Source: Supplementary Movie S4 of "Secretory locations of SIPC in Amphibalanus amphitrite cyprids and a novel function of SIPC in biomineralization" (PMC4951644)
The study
The authors study SIPC (settlement-inducing protein complex), a glycoprotein that triggers settlement of larvae of the same species. Cyprids, the larval stage that explores surfaces before settling, were already known to leave SIPC on surfaces they have visited. An earlier hypothesis was that it comes from the disks on the antennules. The authors use immunostaining and electron microscopy to ask where on the cyprid body it is released, and separately test the properties of recombinant SIPC.

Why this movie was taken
To observe the behaviour of a live cyprid at a surface. Cyprids were placed in a 24-well tissue culture plate and filmed through an inverted microscope (Olympus). No treatment, stain or fluorescent marker is mentioned for this movie; the image is transmitted light in natural colour. There is one panel, with black bars at left and right. No clock, scale bar or labels are visible in the frames supplied, and the frame interval and magnification are not stated.

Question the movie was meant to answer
How does a cyprid move along a surface, and which parts of its body come into contact with that surface?

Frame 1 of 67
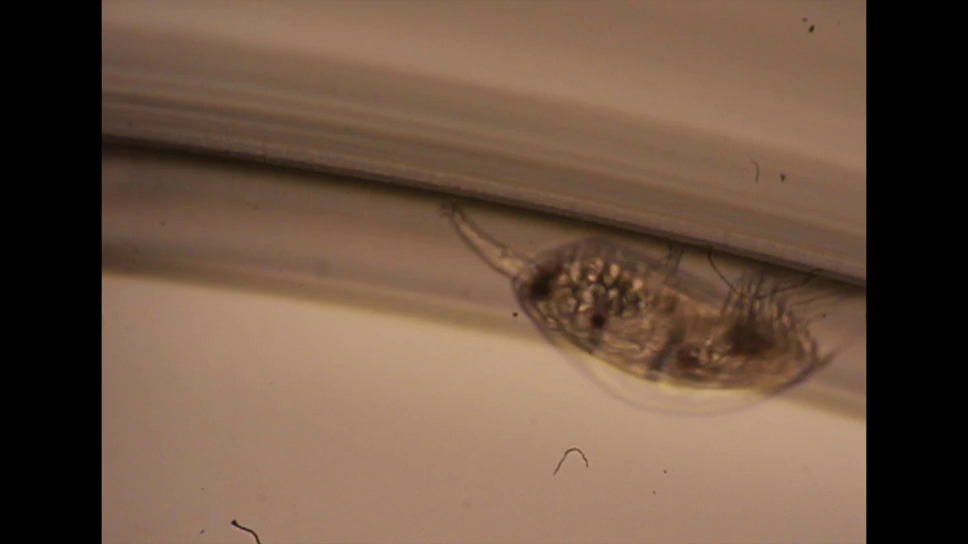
The cyprid, the non-feeding last larval stage of the barnacle, appears to be holding onto the well wall while its body hangs close by, ventral side toward the plastic. One extended antennule reaches forward from the carapace, with its tip at or very near the wall. A second, short forked appendage spans the gap between the wall and the middle of the ventral margin; it is probably the other antennule, trailing behind, although one frame cannot exclude debris. In cyprids generally, each antennule ends in an attachment disc that adheres temporarily, and the two alternate as the larva walks and tests a surface. The transparent bivalved carapace encloses refractile globules, probably the lipid reserves that fuel the search, and a dark spot that is probably an eye. Toward the rear, the setose thoracic limbs, normally used for swimming, project from the ventral gape toward the wall; the caudal rami probably form the tail end.

This posture bears on the study's question: SIPC footprints were attributed to the antennular discs, but any other part that touches the surface could also deposit it. Unstained transmitted light shows anatomy and contact, not SIPC itself. One frame cannot separate stepping from resting, nor true contact from overlap in projection.

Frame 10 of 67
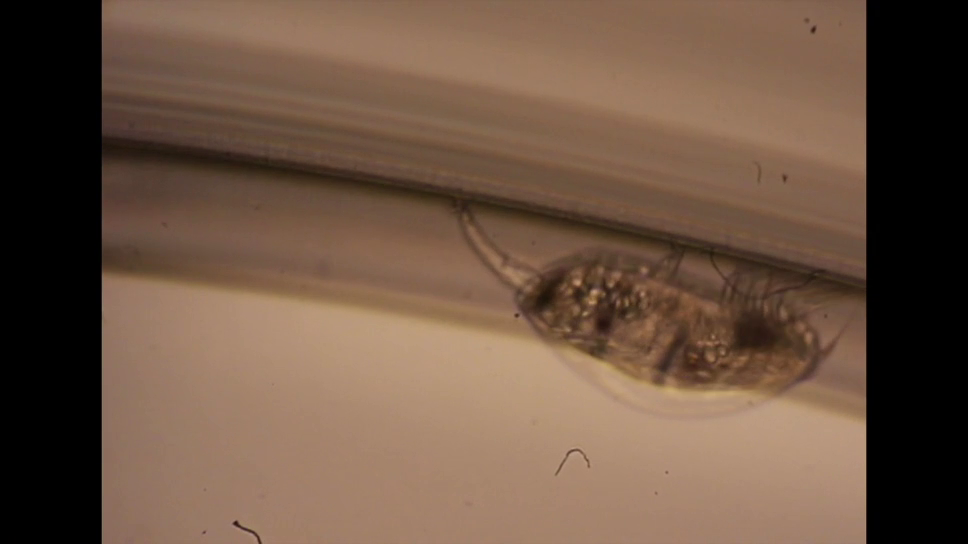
The cyprid stays at the same patch of wall and shifts its body about its front end, with no net travel along the surface. The forward antennule's tip remains at or very near the plastic, moving only slightly, while its shaft bends more and the front of the carapace swings a little away from the wall. The forked mid-ventral appendage also keeps its place on the wall, as expected if it is the second antennule holding a rear foothold. Lipid-like globules and the probable eye change their alignment, suggesting that the body also rolls. Antennular muscles pulling against temporarily held discs could produce this, though limb thrust or water motion may contribute; no alternating step is visible.

The thoracic limbs beat once. From about frame 7 their shafts and setae sweep down and disappear from the gap, and by the current frame they stand out again toward the wall. The wall and a nearby fibre keep the same focus throughout, so this is limb movement. The tail appendages tilt too.

The long curved filaments near the limbs stay fixed relative to the wall while the larva moves, so they are probably debris fibres; the limb shafts and setae remain the parts that approach the surface here.

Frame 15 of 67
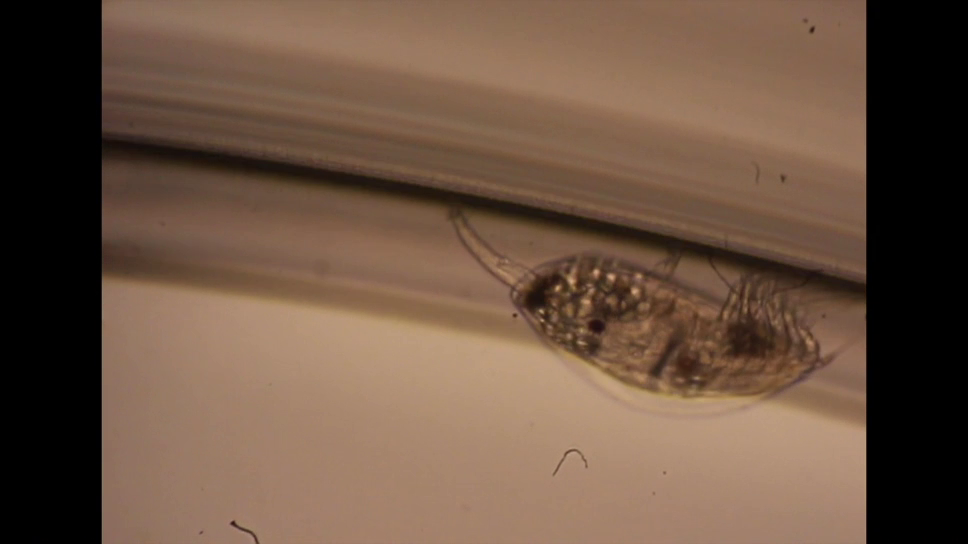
The cyprid pauses, holding its place with no step, limb beat or travel along the wall. The antennule keeps the same gentle bend and its tip stays at or very near the plastic, while the carapace and tail barely move relative to the wall. The probable second antennule also still spans the gap at mid-body. Temporarily adhering discs could hold this posture with little muscular work, though contact itself is not resolved.

The apparent late change is mostly refocusing, since the wall edge changes with the larva. It now resolves a compact, round pigmented spot, strengthening its identification as a compound eye, and packed globules that are probably lipid. The thoracic limbs appear as a row of slender, curved shafts extending from the ventral gape toward the wall, without a demonstrable stroke, so they remain candidates for surface contact.

This focus sensitivity weakens my earlier inference of a body roll from the alignment of internal structures, but not the limb beat, during which the wall stayed in the same focus.

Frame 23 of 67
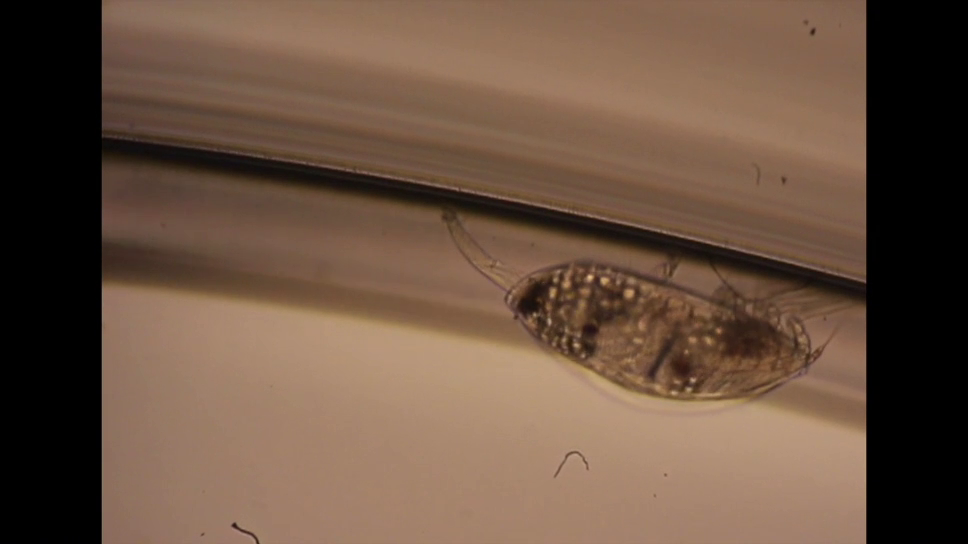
The cyprid sweeps its thoracic limbs backward while its front end stays in place, so the limbs can work without the larva leaving the surface. The row of curved shafts that pointed toward the wall first swings toward the tail, over two or three frames. The limbs then draw in against the ventral gape as a compact bundle, with a fan of fine setae trailing rearward close to the wall. Over the last few frames a few short shafts lift again toward the plastic, the start of a partial recovery. Focus shifts too, but it cannot explain the change in limb direction, so this is a real stroke.

In swimming cyprids such a backward sweep gives forward thrust. Here the body creeps forward by only about 2% of its length; the front antennular tip shifts slightly with it, while the probable second antennule at mid-body keeps its place on the wall. Temporary adhesion of both antennules probably resists the thrust, although the front tip's shift argues against a completely fixed hold there. The setae pass close enough to brush the plastic, but contact, and any SIPC transfer, remains unproven.

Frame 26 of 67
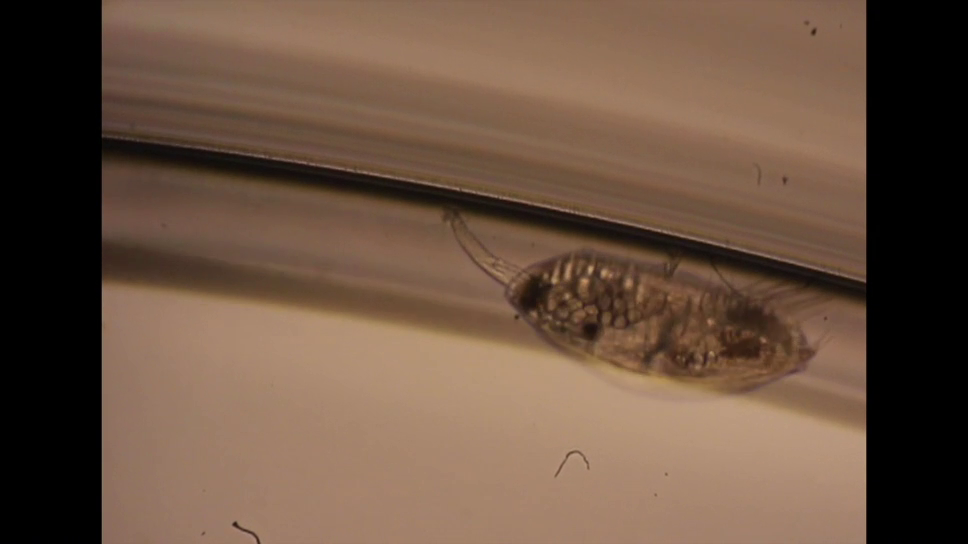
The cyprid stays anchored at its front end while its body tilts or rolls beside the wall. The antennular tip keeps its place and the shaft its gentle bend, with no step, yet the middle and rear of the carapace shift slightly toward the plastic. The eye barely changes position while its outline sharpens, and the carapace margin softens. Because the wall edge looks unchanged, body movement in depth is likelier than refocusing alone, so the frame 10 roll regains some support. Antennular muscles flexing against an adhering disc could produce it, as could recoil after the limb sweep.

The globules behind the front end now resolve as a mosaic of close-packed, polygonal units, probably the oil cells whose lipid fuels the non-feeding cyprid; some earlier bright "globules" were probably these cells acting as lenses.

The thoracic limbs remain folded back, their setae still trailing near the wall without another clear stroke. The larva thus brings its body closer to the surface, but carapace contact is not shown.

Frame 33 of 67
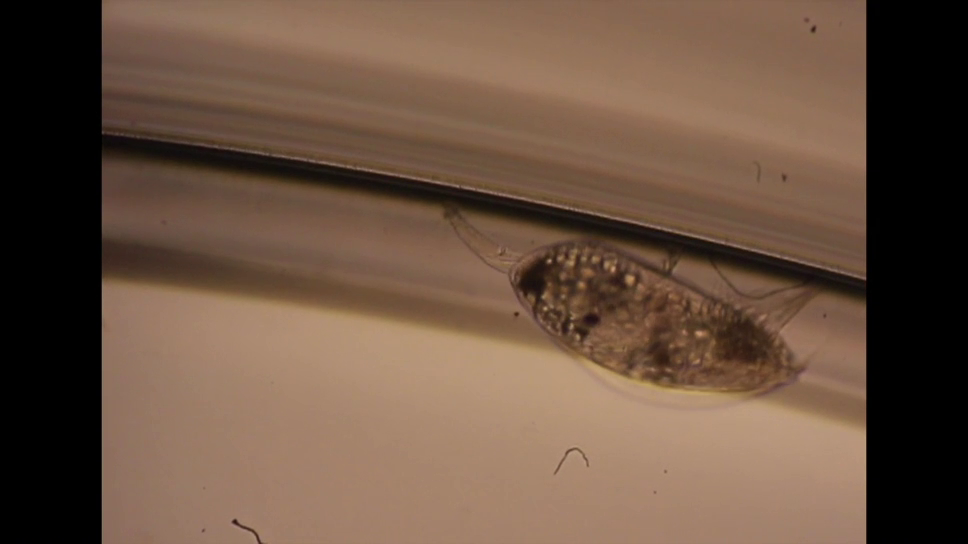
The cyprid pivots beside the wall without letting go or travelling. It hardly moves at first; then the front of the carapace rises toward the plastic while the tail swings away, clearest over the last few frames. The front antennular tip holds its place and the antennule's base moves a little nearer to it, so antennular muscles are probably flexing against a temporarily adhering disc. The forked mid-ventral appendage, probably the second antennule, also stays fixed on the wall while the body tilts past it, so the larva seems to reorient on two footholds. Torque from the thoracic limbs or water motion could contribute. No alternating step appears.

The pivot brings the ventral margin just behind the front antennule's base close to the wall edge, making the anterior carapace a new candidate for contact. The limb setae now form a narrower fan angled more steeply across the gap, their tips still close to the wall although the rear has withdrawn. Neither contact nor SIPC release is shown.

The oil-cell mosaic gives way to bright points as the carapace margin and the stationary debris fibre sharpen. Refocusing probably contributes, so I cannot infer further roll, and frame 26's evidence for roll is less secure.

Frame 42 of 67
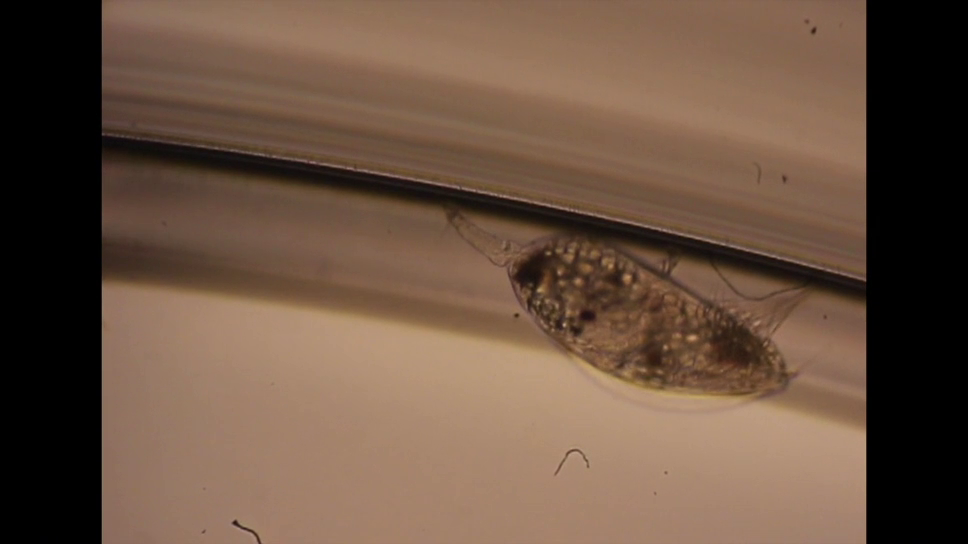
The cyprid draws its front end up to the wall, continuing the earlier pivot until the carapace appears to touch. The gap between the anterior ventral margin and the plastic, clear at frame 26, has closed: since about frames 34–36 the margin just behind the front antennule's base meets the dark wall edge. This makes the anterior carapace a candidate contact area of its own, though the dark edge hides the last of the gap and overlap in projection is not excluded.

The front antennular tip stays at the same patch while its shaft looks shorter and more bent, so muscles flexing its segments are probably pulling the body in against an adhering disc. The probable second antennule also keeps its place on the wall, its exposed part shortening as the margin tilts. The eye and tail shift forward slightly, the tail without approaching the wall. No limb stroke accompanies this gradual drift, which makes limb thrust a less likely cause, although water motion remains possible. With both footholds unchanged, this is not yet a step.

The limb setae keep their fan across the gap, their tips near the plastic. That is compatible with trailing or brushing setae, but neither setal contact nor SIPC deposition is resolved.

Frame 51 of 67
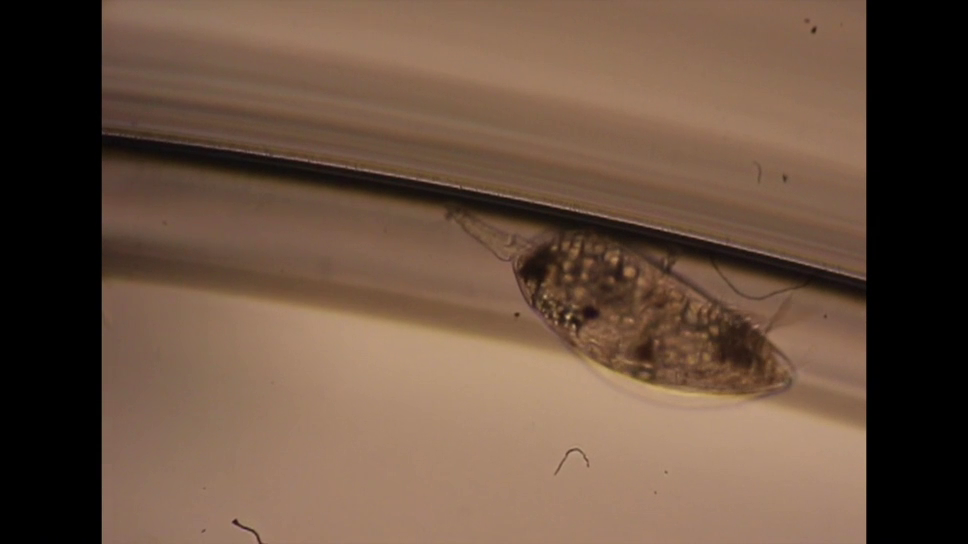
The cyprid keeps the front of its ventral carapace up against the wall edge while it pulls its thoracic limbs and tail appendages in. The front first rises a little more, around frames 45–46, so that the margin behind the antennule's base overlaps the wall edge along a broader stretch, apparently in contact. It then slips back slightly and the antennule looks straighter, but the gap does not reopen. The front antennular tip and the probable second antennule at mid-body both keep their places, so there is no new foothold.

The setal fan spans the gap to the wall until about frame 48. Then, quickly, it shrinks to a few faint setae, the limb shafts along the ventral edge become less distinct, and the projecting tail appendages disappear, leaving a smooth, pointed rear outline. The wall edge and nearby fibre look unchanged, so retraction is the best explanation. Thoracic muscles probably flex and withdraw the limb-bearing trunk; carapace closure could help hide it.

Any setal brushing would therefore be intermittent and independent of antennular attachment. The anterior carapace, by contrast, stays at the surface throughout, though projection cannot prove touch.

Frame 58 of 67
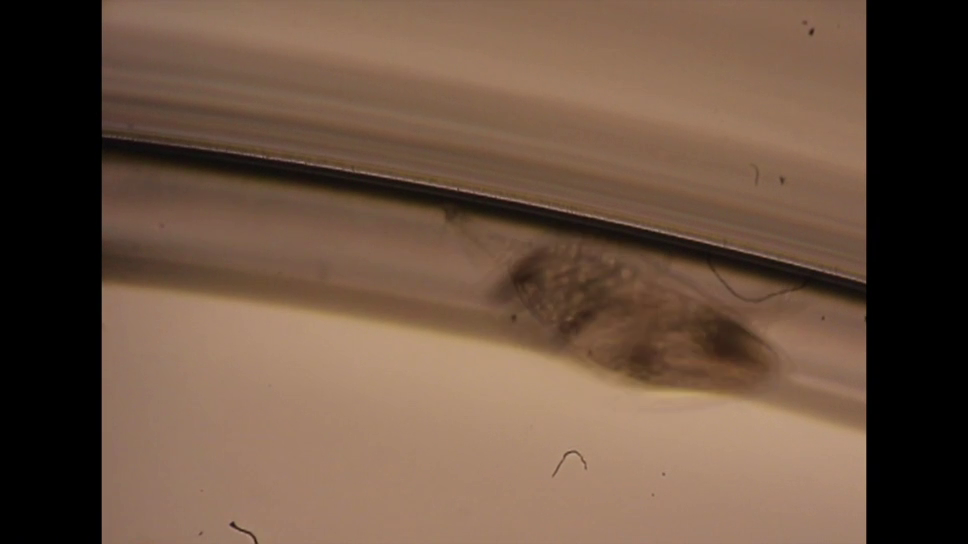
The cyprid lets go of its rear foothold and lurches forward. The forked appendage that held to the wall at mid-body from the first frame through frame 57 is gone from its place in the last frame, while the debris fibre beside it stays. Having left with the larva, it was part of it: almost certainly the second antennule, now released. In the same frame the carapace smears into overlapping outlines while the wall stays sharp, and its front begins to swing away from the plastic it had been pressed against.

Release of the trailing disc frees the body to swing over the leading one, as a bipedal step requires. The leading antennule's muscles, stored tension or a thoracic limb beat could each supply the push; the blur does not separate them. In other work, cyprids detach a disc by force, twisting or peeling it off (PMC3708932). The leading tip still appears at its old patch of wall, though image blending could preserve its earlier position.

Before this, the limb retraction proved brief: over a few frames the setal fan and tail appendages opened again while the body and antennules hardly moved.

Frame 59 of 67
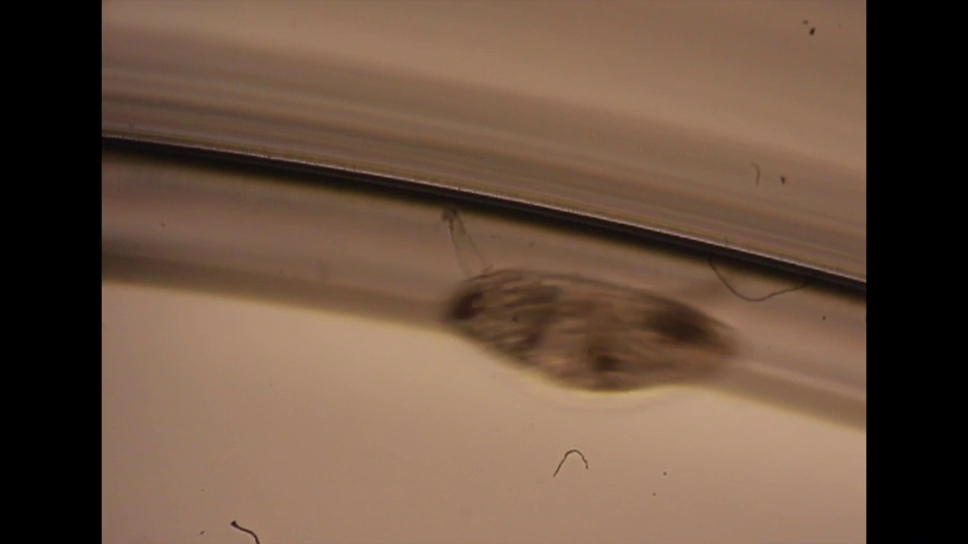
The cyprid surges forward and swings around its leading foothold, with the trailing antennule now free, so this is the body-swing of a step. Its whole body advances by about 17% of its length in a single frame, and the internal structures streak along the body axis while the wall and debris stay sharp. The leading antennular tip remains at the same patch of wall, answering frame 58's doubt that blending had preserved its old position.

The carapace front drops away from the wall, reopening the gap and ending its apparent contact with the plastic, while the rear swings toward it: the body axis has turned by more than 10° since the last frame. The antennule, now clearly outlined, slants backward from the tip to its base instead of trailing behind it at a shallow angle. The adhering disc turns the forward push into a pivot; whether the push comes from antennular muscles, a thoracic limb beat or both is not shown. No distinct setal fan spans the gap, but blur hides the limbs' position. The freed antennule is not visible, and no new foothold has formed.

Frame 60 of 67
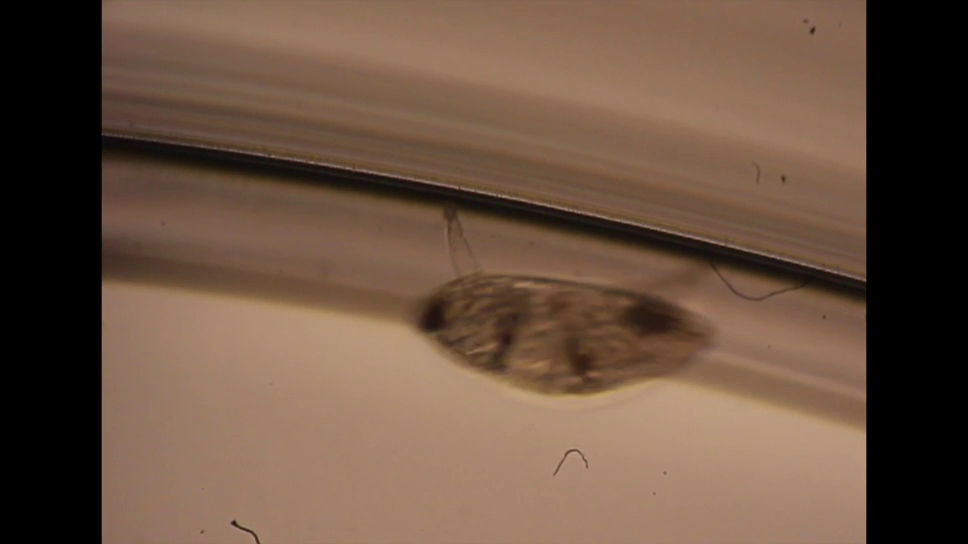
The cyprid keeps moving forward around the same foothold, but the surge is slowing. Its body advances by about a tenth of its length, a little over half the previous jump, and its internal structures streak less. The front swings a little farther from the wall and the rear toward it, so the pivot continues. Drag and the tethering antennule probably absorb the momentum.

The antennular tip stays at its patch while the shaft turns to stand more nearly upright to the wall. The carapace front travels farther than the visible base of the antennule, so the body is passing beneath its own attachment, the geometry of a stance phase in walking. Two lines converge on the tip; they are probably the two edges of one transparent shaft, since the other antennule left the wall at frame 58, so a single disc appears to carry the load.

A faint, blurred band between the rear carapace and the wall may be extended limb setae, but contact is unresolved. No new foothold appears.

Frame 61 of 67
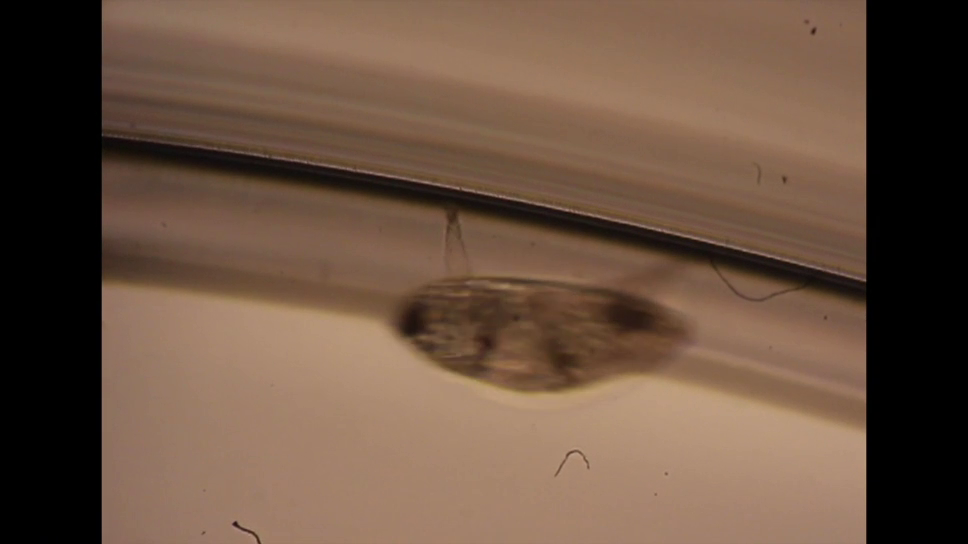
The cyprid is still gliding forward beneath the same foothold, covering about 7% of its length, less than in the last interval. Internal structures remain streaked along the body axis, so the larva has not stopped. The front swings slightly farther from the wall while the rear keeps roughly its distance, continuing the pivot.

The antennular tip stays at its patch and the shaft now stands nearly upright, its visible base shifting only about half as far as the carapace. The carapace is therefore sliding past the antennule, probably as the limb's basal joints rotate backward. A cyprid's stance phase would look similar, and in another barnacle's cyprids the attached antennule swings like an inverted pendulum (PMC9254672), but momentum could also rotate the joint passively. The two converging lines look like the edges of one shaft.

The faint band beside the rear moves forward with the body, which strengthens its identification as the thoracic setal fan, spread rearward close to the wall. Setal contact and SIPC transfer remain unshown.

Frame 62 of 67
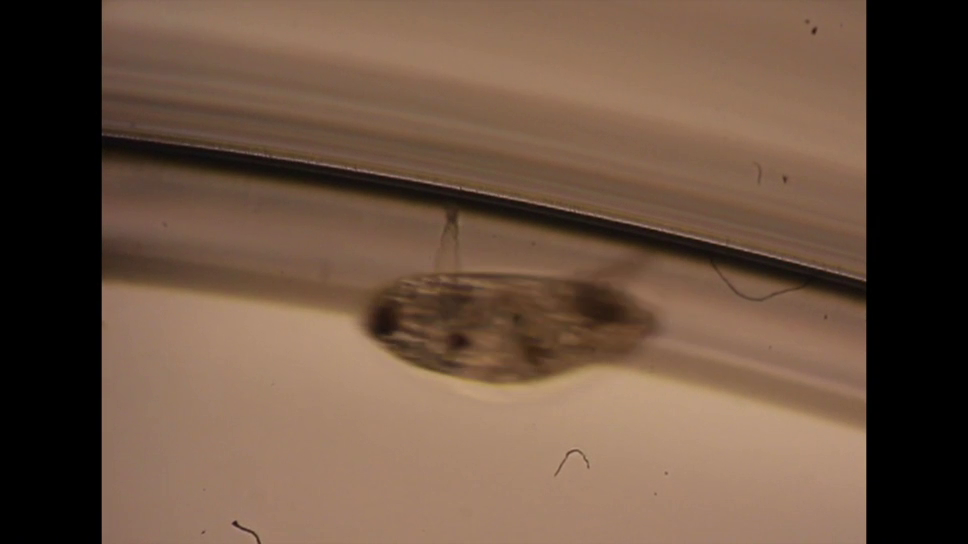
The cyprid keeps gliding forward past the same foothold without slowing: it covers about a tenth of its length, slightly more than in the last interval. Either propulsion continues, from the antennular muscles or the thoracic limbs, or uneven frame timing makes the speed seem to vary.

The antennular tip does not move, while the shaft's visible base shifts forward only about a third as far as the carapace and now stands almost square to the wall. The carapace is thus still sliding past the attached antennule, probably as its basal joints swing backward. The two lines that spread below the tip widen smoothly toward the base, as the edges of one tapering, transparent shaft would; the released antennule is still not visible.

The front now hangs farther from the wall than the rear, tilting the body by about 14°, so the head end is well clear of the plastic. The faint band beside the rear travels with the body, still reaching toward the wall. This fits a trailing setal fan sweeping along near the plastic, but contact and SIPC transfer are not resolved.

